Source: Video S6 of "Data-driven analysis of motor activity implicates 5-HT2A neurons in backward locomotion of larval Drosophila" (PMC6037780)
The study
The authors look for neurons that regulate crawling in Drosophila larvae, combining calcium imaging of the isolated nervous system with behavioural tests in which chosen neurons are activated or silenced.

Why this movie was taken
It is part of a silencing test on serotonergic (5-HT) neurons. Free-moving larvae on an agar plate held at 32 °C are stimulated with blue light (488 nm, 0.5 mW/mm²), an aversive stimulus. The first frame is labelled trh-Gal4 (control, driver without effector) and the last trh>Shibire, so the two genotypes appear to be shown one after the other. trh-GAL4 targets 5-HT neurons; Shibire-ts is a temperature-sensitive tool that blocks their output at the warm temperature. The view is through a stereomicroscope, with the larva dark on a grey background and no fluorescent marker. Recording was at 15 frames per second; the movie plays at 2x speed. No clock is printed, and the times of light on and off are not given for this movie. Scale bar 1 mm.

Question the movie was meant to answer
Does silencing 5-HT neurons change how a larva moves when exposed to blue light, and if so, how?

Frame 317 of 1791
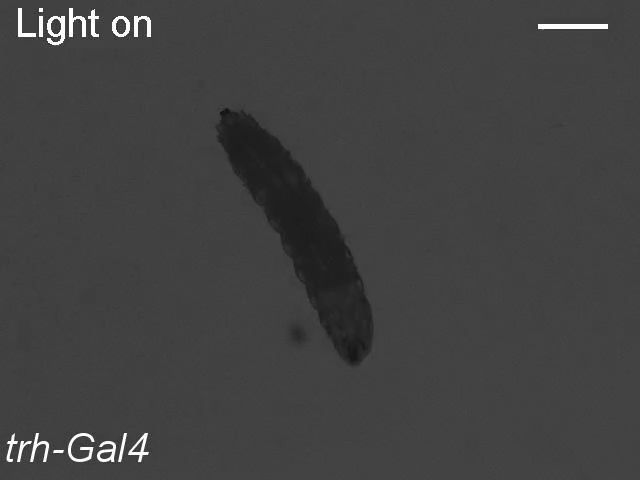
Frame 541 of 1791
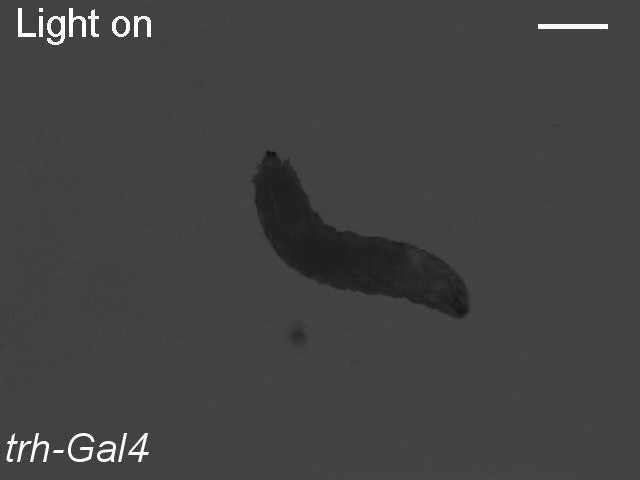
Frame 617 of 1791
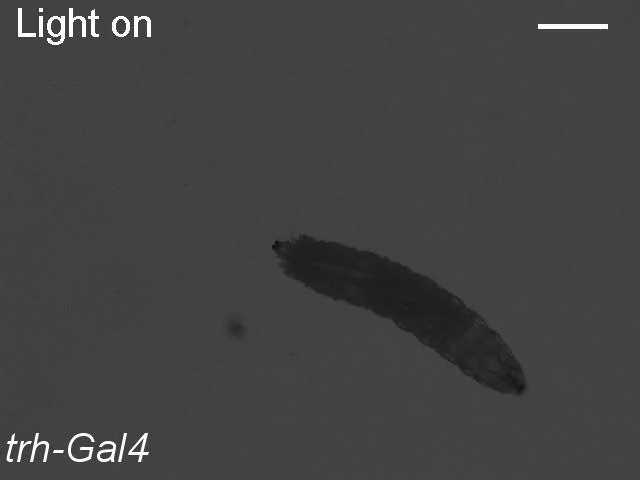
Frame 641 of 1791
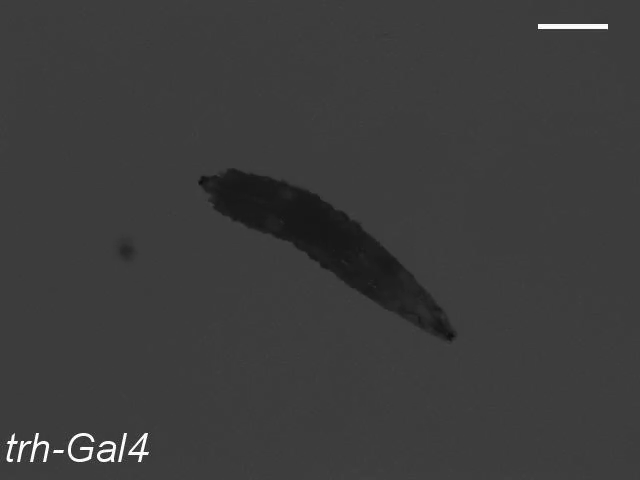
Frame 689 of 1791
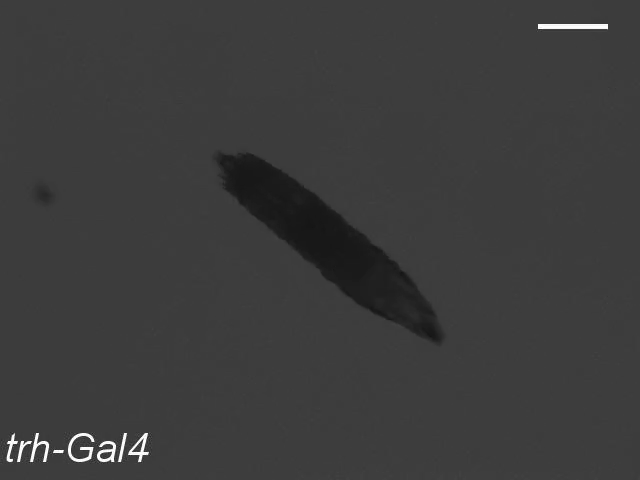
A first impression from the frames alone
Light-evoked pausing and head casting is much shorter in the serotonergic-silenced larva. Frames show that both larvae stop and cast to both sides after light onset. The control's tail stays nearly fixed for about 9 s with repeated reaches and sweeps. The trh>Shibire tail is held for about 3 s, with one sweep to each side before a heading is taken. Onset latency and two-sided casting look alike, so the difference lies in how long the turning state lasts. Inference: serotonergic output may sustain turning or delay the return to running after aversive light. There is one larva per genotype, so individual variation is a sufficient alternative.

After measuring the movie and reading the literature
Shorter light-evoked stop in one serotonin-silenced larva
When blue light came on, the one fly larva filmed with silenced serotonin neurons stopped and swung its head for about 3 seconds while the one control stayed in place for about 12, but one larva of each kind cannot show that serotonin is the cause, and an earlier study of many larvae found the opposite trend.

What cannot be tested comes first. The movie has one larva of each genotype and one light pulse each, with no permissive-temperature run and no second silenced larva in any movie. Whether serotonin sets the length of the light response is therefore untested here.

What is seen: a crawling larva struck by blue light stops, swings its front end from side to side and then leaves on a new heading. In the control, with the ground fixed by a spot on the agar, the tail stays within 0.16 mm for about 11.4 s and has advanced 1 mm only by 15 s, with three head sweeps. The trh>Shibire larva makes two sweeps and its tail moves by 3.4-3.8 s. Regular strides return at about 3.5 s against 13-14 s. Both begin to turn at about 1.2 s, and light step and duration match. The reader's 9 s for the control is too short.

By eye, a bulge travels from mid-body to tail in the control between 1 and 4.6 s. It may be a backward wave, the event the paper counts and finds reduced in trh>Shibire (Fig. 7a). My measurement does not establish it: 5 of 9 positions peak in tailward order, 4 do not; the silenced larva shows a loosely similar order; the known forward strides are not resolved by the same test; and the tail takes no clear backward step.

Other movies warn against a genotype reading. By eye, 0 of 4 larvae in S5 and S7 resumed sustained crawling as early as the silenced larva. But the three controls range from about 7 s to over 15 s, and with a strict 0.3 mm threshold the S7 control leaves at 1.7 s on a weak registration, so the ranking depends on definition. Ordinary larvae turn with one cast or many, and one of four stimuli per larva is shown.

The nearest published work points the other way. Rodriguez Moncalvo and Campos silenced neurons with the same type of driver using tetanus toxin and found a stronger light response (0.50 against 0.33, 21 larvae each); the larger Ddc set showed more pausing and turning. Acute against chronic block, or light strength, could reconcile the two, but that is inference. What is left as new is a shorter bout under acute block in a single larva.

Judgement: the difference is real in this pair; its cause cannot be told. Individual variation is most likely (0.63), the paper's backward-wave phenotype next (0.22). Rescoring the authors' recordings for time to first sustained forward crawl would decide.

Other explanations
1. The paper's phenotype seen from another side (0.22): silencing reduces light-induced backward peristalsis, so a larva that makes no backward wave resumes crawling sooner. For: bulge moving tailward by eye in the control; group data in Fig. 7a, p = 0.005 and 0.006. Against: the width test fails its positive control, 4 of 9 positions are out of order, trh>Shibire shows a loosely similar front-to-back order, the tail takes no clear backward step, and the candidate wave fills only 3-4 s of about 12 s.
2. Serotonin output prolongs the turning state (0.12). For: duration differs while latency is alike (about 1.2 s). Against: 1 larva each; chronic silencing of the same driver's neurons increases the light response (0.50 v 0.33, n = 21 each), and the larger Ddc set shows more pausing and turning; the 5-HT2A>Shibire larva keeps turning until about 15 s.
3. Stimulus, timing or tracking artefact (0.03). Against: matching light step and window, no repeated frames, fixed ground spot in the control. Larval age and prior state cannot be checked.

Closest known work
Nearest: PMC2711092 (opened), Rodriguez Moncalvo and Campos 2009. Same: serotonergic silencing with TRH-GAL4 and light-evoked pausing, head swinging, turning. Differs: opposite direction (foraging index 0.50 v 0.33; wandering 0.29 v 0.13; TRH mutants likewise), chronic tetanus toxin, distance index rather than bout length, with detailed turn kinematics on Ddc neurons. What is left as new: only a shorter bout under acute block, in one larva.
PMC6037780 (source, opened): same assay, backward waves only.
PMC7605633 (opened in part): blue light and AMB/MDN neurons; bending, stopping and backward crawling; no serotonin silencing in the passages returned.
PMC5507455 (opened in part): light-evoked turns with one or many casts in ordinary larvae.
PMC3934909, PMC4773565, PMC3474743: search results only, not opened.

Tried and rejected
Optical-flow strain kymographs on all six larvae: too noisy at 0.2 s sampling to resolve forward strides, so not used to count waves. Peak-width ordering: fails to order the known forward strides before light and gives a loose front-to-back order in both larvae, so it cannot establish a backward wave in the control or its absence in trh>Shibire. Background registration worked for the S6 control, was mostly 0.3-0.47 in the S6 trh>Shibire bout, weak for the S7 control (0.32) and 5-HT2A>Shibire (0.20), and failed for the S5 control (0.05, track discarded in favour of droplets by eye). First S5 segmentation was wrong and redone. Whole-body bend (75 v 28 deg) is not offered as a cast-angle comparison.

